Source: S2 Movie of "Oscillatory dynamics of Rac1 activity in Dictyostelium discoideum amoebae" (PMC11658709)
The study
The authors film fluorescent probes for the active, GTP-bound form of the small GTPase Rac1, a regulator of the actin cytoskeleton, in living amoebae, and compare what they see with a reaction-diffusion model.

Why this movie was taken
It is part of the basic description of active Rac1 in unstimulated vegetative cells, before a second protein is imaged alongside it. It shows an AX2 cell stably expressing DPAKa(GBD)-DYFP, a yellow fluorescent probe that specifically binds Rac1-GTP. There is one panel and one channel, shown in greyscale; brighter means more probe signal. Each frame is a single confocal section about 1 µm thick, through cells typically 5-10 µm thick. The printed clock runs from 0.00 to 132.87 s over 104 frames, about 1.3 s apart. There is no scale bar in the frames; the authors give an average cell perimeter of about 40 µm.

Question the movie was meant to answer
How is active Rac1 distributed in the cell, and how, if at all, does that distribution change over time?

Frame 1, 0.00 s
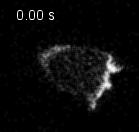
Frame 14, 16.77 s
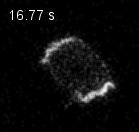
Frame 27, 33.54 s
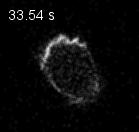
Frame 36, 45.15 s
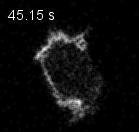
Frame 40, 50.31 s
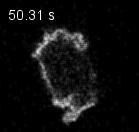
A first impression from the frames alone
A pair of active Rac1 domains turns about 140 degrees in one sense while staying opposed and without an imposed cue. Seen: the axis joining the two Rac1-GTP domains turns through about 140 degrees (estimated by eye) in one sense. The domains stay roughly opposite each other while each changes strength and shape. Until about 45 s the opposite domain extends one edge while its other edge stays put, and later its trailing shoulder goes dark in place. Rigid turning of the cell would not give this. Inference: self-activation with lagging inhibition, or depletion of inactive Rac1, could carry two domains around a closed membrane. The movie covers less than half a turn, so periodic rotation is not shown.

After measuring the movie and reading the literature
Paper's own rotating pair of Rac1 patches
In one amoeba, two opposite patches of active Rac1 turn together by about 146 degrees around the cell edge, which is exactly what the authors published this movie to show, under the name 'rotating dipole'.

What could not be tested comes first. This is one cell, followed for less than half a turn, with no landmark inside it; interior texture failed its own control. No second rotating dipole was opened. Mechanism is untested.

The cell carries two bright arcs of active Rac1 on opposite sides. The first reader said that the line joining them turns about 140 degrees one way, and it does: 145-148 degrees clockwise, with almost no backward steps, at three thresholds with the timestamp masked. Bleaching, saturation and repeated frames do not explain it.

The arcs do not move like paint on a turning ball. The upper arc first spreads forward by about 65 degrees while its rear stands still for about 40 frames; later its front stops and its rear retracts. The opposite arc falls from a peak of 224 to 83 near frame 29 and then returns, so the pair is briefly almost a single arc. Against a purely chemical wave, the cell's long axis turns by the same amount (r = 0.99); which leads is not shown. In S7, a one-domain cell, an internal spot turned 124 degrees while Rac1 turned 394: the pattern outran the contents, but the contents turned too.

Controls are mixed. The stationary dipole is a clean negative, +16 degrees. The oscillating dipole and the oscillating monopole can swing by 92-224 and about 157 degrees within 104 frames, although back and forth rather than one way; the oscillating dipole's value depends on threshold. Ruffles or cups crossing one thin section therefore remain a real rival.

None of the main claim is new. The file's legend is 'Representative rotating dipole', S1A shows this cell, S4B plots a rotating-dipole kymograph beside a simulation, and the Results count 3 of 85 and 8 of 93 cells. The reader's inferred mechanism, self-activation with depletion, is the authors' own. Spontaneous rotation of Dictyostelium shape and Ras and PIP3 waves were known before.

Two details were not found in the passages read. The stepwise edge motion is seen once, and a lag test did not support it as a rule. The other is a clock mismatch: figure labels of 34, 81, 127 and 167 s fall, by eye, on frames stamped 25.8, 60.6, 95.5 and 125.1 s, fitting 1.72 against 1.29 s per frame. Angles are unaffected, speeds are uncertain by a third. The finding is sound and already published, so interest is low.

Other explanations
(1) Whole-cell turning as the sole cause: about 7%; as a partial contributor it is not excluded. For: equal co-rotation of the long axis in S2; the internal spot in S7 turns in the same sense. Against: the upper domain's rear holds for about 40 frames while its front moves about 65 deg; later the reverse.
(2) A fixed 1 µm section meeting successive ruffles or macropinocytic cups: about 15%. For: the lower domain fades and re-forms; the authors say some domains are cup cross-sections, e.g. S4; in S4 and S3 the same measure can also swing by 92-224 deg within 104 frames. Against: the S2 turning is nearly unbroken (monotonicity 1.04). No volume data.
(3) Segmentation or timestamp artefact: about 1-2%. Unchanged with the stamp masked at thresholds 10, 14 and 18.
(4) Fixed chirality: not testable in one cell; the paper shows a clockwise-to-counterclockwise switch in a monopole.

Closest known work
Nearest: PMC11658709 (source, opened in passages): same cell, same claim. Left as new: only descriptive detail of edge motion in one cell, and a time-label mismatch.
PMC2581918 (opened, passages): vegetative and starved Dictyostelium show spontaneous elongation, rotation and oscillation of shape, 2.5-3.5 min, correlated with F-actin. Same: rotation without a cue. Differs: shape and F-actin, not Rac1; the source paper says no bipolar F-actin rotation was detected there.
PMC6432713 (opened, passages): Ras-GTP and PIP3 waves along the periphery. Same: travelling active-GTPase domain. Differs: another GTPase; cells treated with latrunculin and caffeine.
PMC6799977, PMC3305346 (abstracts only, not opened): mechanochemical wave model of migration; shape waves in Dictyostelium.

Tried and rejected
Interior texture as a landmark in S2: synthetic control not recovered. A stationary notch at about 105 deg: artefact of an over-large timestamp mask. Main-movie row of a check: mask on wrong rows, false long-axis value of +29; replaced by checks. First S7 spot tracking mis-picked some frames; repeated with a continuity constraint. My earlier statement that the oscillating dipole cleanly lacks axis turning: withdrawn, threshold-dependent. Front/rear lag test: no support; S1 edge tracking failed. Rotation period from S2: not measurable, under one turn and two time bases.

